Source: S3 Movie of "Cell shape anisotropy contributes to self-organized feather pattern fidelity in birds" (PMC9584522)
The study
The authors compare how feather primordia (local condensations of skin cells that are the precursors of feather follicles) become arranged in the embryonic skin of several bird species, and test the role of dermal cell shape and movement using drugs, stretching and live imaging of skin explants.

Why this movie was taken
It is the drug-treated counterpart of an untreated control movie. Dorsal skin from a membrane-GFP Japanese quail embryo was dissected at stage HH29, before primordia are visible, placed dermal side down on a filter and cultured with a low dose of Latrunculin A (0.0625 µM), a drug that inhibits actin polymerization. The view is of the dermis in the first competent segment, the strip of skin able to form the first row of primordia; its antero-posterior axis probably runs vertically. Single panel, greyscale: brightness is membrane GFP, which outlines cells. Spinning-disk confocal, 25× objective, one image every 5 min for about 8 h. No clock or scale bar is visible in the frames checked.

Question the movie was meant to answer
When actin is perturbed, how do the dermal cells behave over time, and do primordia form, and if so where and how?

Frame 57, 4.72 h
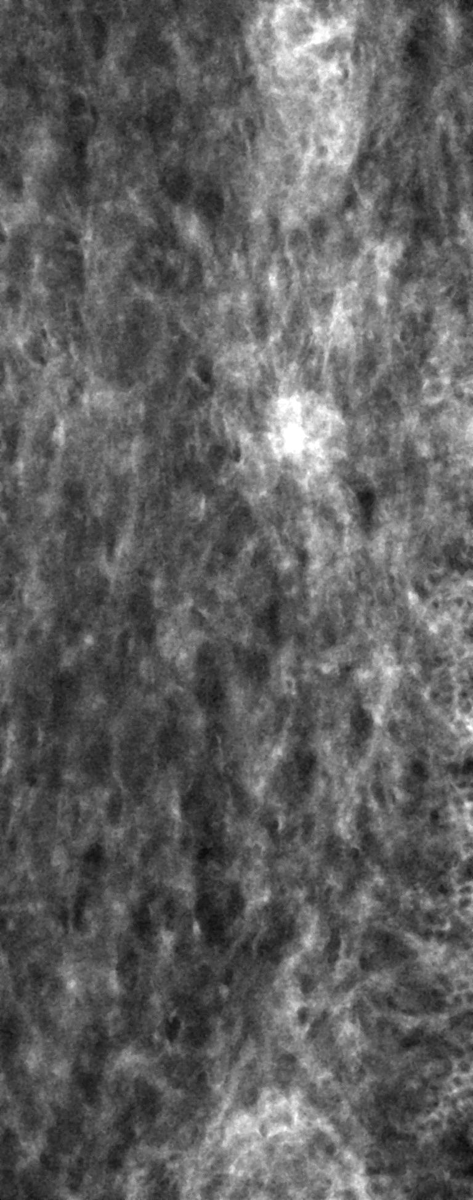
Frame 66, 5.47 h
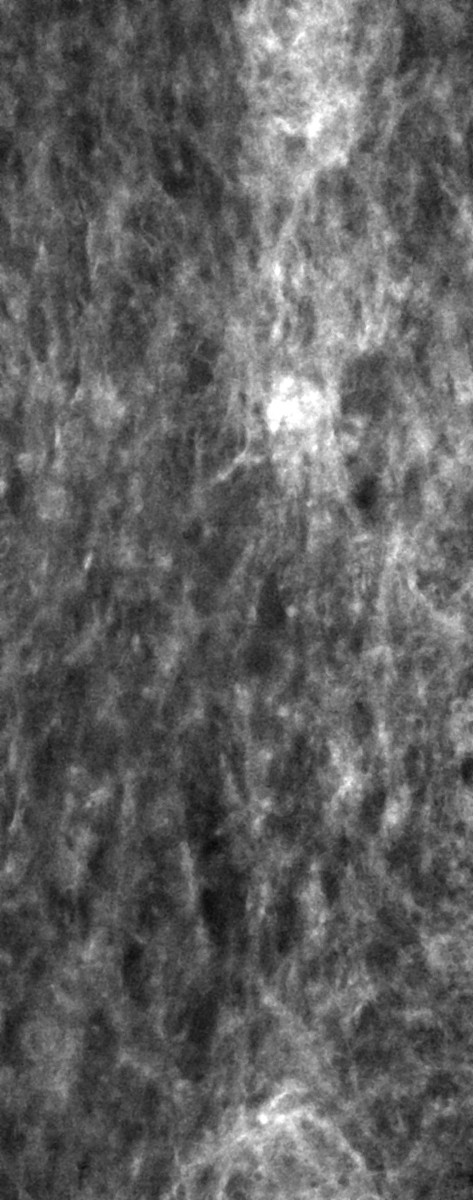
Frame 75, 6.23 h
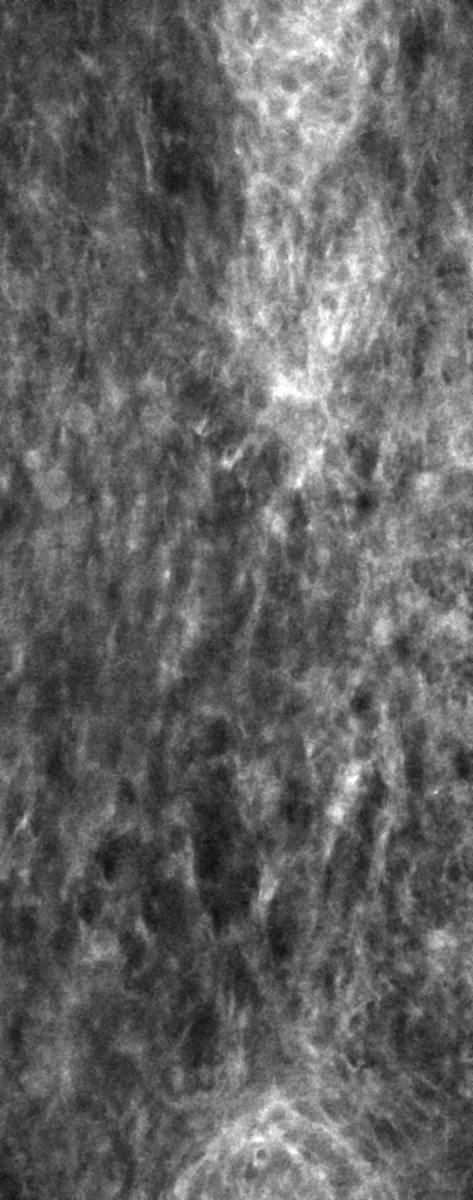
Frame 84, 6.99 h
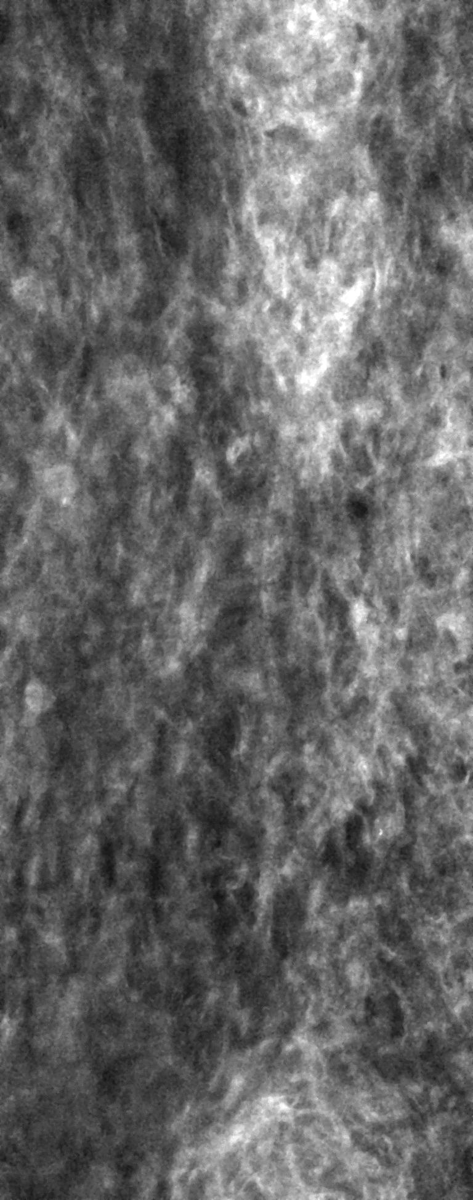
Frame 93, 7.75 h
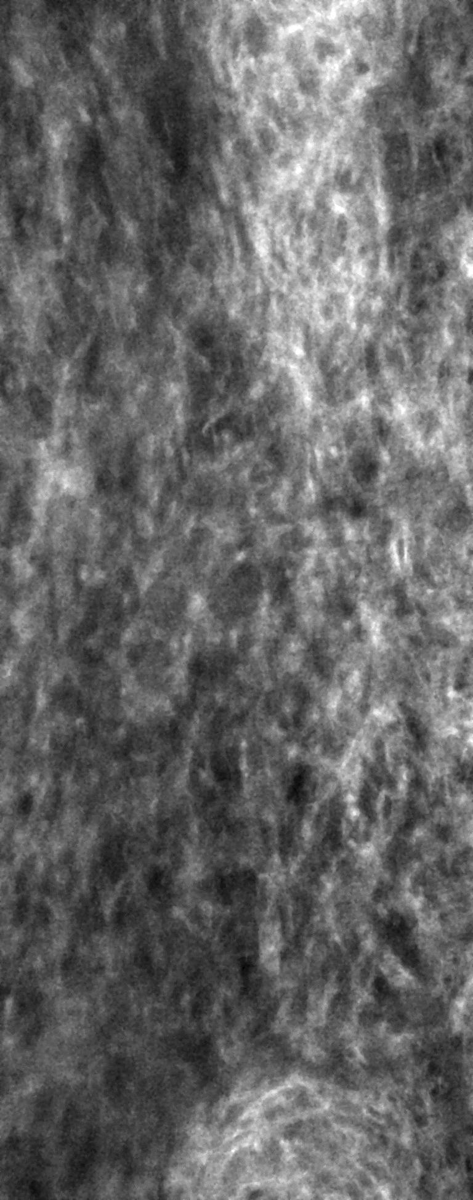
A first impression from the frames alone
The second anterior domain matures ahead of the brightest early focus, in dermis that was only diffusely membrane-rich. Seen: from 4.7 to 5.9 h a loose, mottled patch lies between the compact focus and the anterior aggregate, offset toward the lateral side. The focus is far denser, yet it unravels from about 5.7 h, and this looser dermis becomes the wedge (6.6-7.0 h) and then the rounded whorl (7.5 h). The focus ends as its posterior tip. Inference: the focus may act as a contractile anchor or traction centre that loads and aligns the tissue ahead of it, with the lasting condensation specified elsewhere. The densest early gathering would then be a poor predictor of primordium position. Alternatively, cells of the focus simply streamed forward and repacked. The notes describe the joining but not this separation between focus and final aggregate.

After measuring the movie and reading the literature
Brightest early cell cluster ends as rear tip
In one film of drug-treated quail skin, the brightest early knot of skin cells loosened and ended up as the rear tip of a feather-forming cluster whose centre came from paler tissue ahead of it.

This rests on one focus in one treated movie. Cell-level fate, depth, markers and replicates could not be tested, and the control movie does not clearly repeat it.

Feather primordia begin as local gatherings of dermal cells. In this Latrunculin-treated quail explant one gathering stands out: a compact bright focus behind the anterior aggregate, traceable from about 1 h and still 2.3 times the frame mean at 4.7 h. The first reader noticed that the lasting structure is not centred there. That is right.

Optical flow, checked against known shifts and by template matching, carries the focus forward about 80 px to the rear of the final bright domain. The domain's core came from tissue some 200 px ahead of it. In 9 of 9 tracking settings none of the core disc derives from the focus, and only 6-15% of the whole domain does. The focus fades from about 5.9 h. No cut, saturation or abrupt loss of sharpness explains this. Several details go against the first account: the loose patch leans to image right, probably medial; it was already bright tract; it outshines the focus material only from frame 86; and the gap to the anterior aggregate nearly fills, so it may be the rear lobe of one primordium.

The mechanical reading is untested and fares less well. The focus region converges and dermis behind stretches. But the focus moves further forward than the tissue ahead, most shortening in front follows its loosening, and the core gains no clear alignment. The core also brightens without shrinking in plane, which I cannot explain; movement in depth may contribute.

Nor is this a rule. Of five bright gatherings in the two segment movies, this one is clear, the control's anterior focus is suggestive but spoiled by a cut, and three simply persist where they formed.

The paper presents this movie as an example of fusion (Fig 7E, 7K, S20B) and mentions transient structures. In S20B the single fused position sits in paler tissue between two bright regions, as a centroid of a joined mask would. Its fixed-tissue figures of the same treatment (Fig 5, S16-S18) do not address the point. Ho and colleagues had already filmed unstable intermediates resolving in chicken skin (PMC6383868). What is left is a fate map of one focus: a new case of a known kind. The useful test is to photoconvert focus and patch cells, in control and treated skin, and map both at 8 h.

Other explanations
1. Focus cells stream forward to form the core. Against: 0.000 of the core disc in 9 of 9 settings and two trackers. For: individual cells could cross unseen by flow. About 0.08.
2. Focus is a traction anchor that loads and aligns tissue ahead. For: local convergence, stretch behind, shortening of the zone between focus and patch (AP 0.70 by frame 92). Against: it is not fixed, moving forward 72 px in frames 57-92 against 48 (patch) and 37 (core); that zone's AP ratio was still 0.99 at frame 72, so the shortening follows the loosening; core coherence 0.31 to 0.33 with one transient 0.42, left background 0.33 to about 0.3. No force was measured. About 0.1 for a causal role.
3. Depth change: cells leave or enter the plane. For: core brightens without in-plane compaction; sharpness falls slightly. Against: in-plane flow is continuous, no abrupt focus change. About 0.2 as the main cause of the fading or brightening; it would not by itself put focus tissue in the core.
4. No separate second domain, only the rear lobe of one elongated primordium, as the authors count it. About 0.5 as the right naming; compatible with the explanation above.

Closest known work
Nearest outside paper: PMC6383868 (opened, Ho 2019). Time-lapse of chicken CAG-GFP skin shows 'appearance and resolution of unstable intermediates', with overlapping gene expression; also low-regularity pattern after Latrunculin A release. Same kind of event. Left as new: a tissue-level fate map of one bright focus, showing it becomes the rear rather than the core, in treated quail.
PMC9584522 (opened): source; same movie, reports transient structures and fusion, not which tissue makes the final aggregate.
PMC13226717 (opened, passages): under a 'Jasp-Tx' treatment a dermal condensate forms then disassembles over 30 h; different drug, stage and time.
PMC6791559 (opened, passages): tract segments, density and a reaction-diffusion/chemotaxis model; no live fate of foci seen.
PMC10553821 (opened, passages): newly divided mesenchymal cells disperse and enter condensates; different question.
PMC5507405, PMC6107334 (abstracts only): hair mesenchymal self-organisation and condensation.

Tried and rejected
Drift, splice, saturation and abrupt focus loss. Tracker lag or setting dependence: synthetic shifts, template matching, 9 parameter settings. Alignment of the core by the focus: no clear specific rise. In-plane compaction as cause of core brightening: area ratio 1.04-1.08. Imitating the authors' detector to time the fusion: too threshold-sensitive. Control anterior focus as a firm replicate: rejected, cut or refocus at frames 68-69 (correlation 0.39 against about 0.75). 'Brightest early gathering is a poor predictor' as a general claim: rejected, 3 of 5 gatherings persist in place.

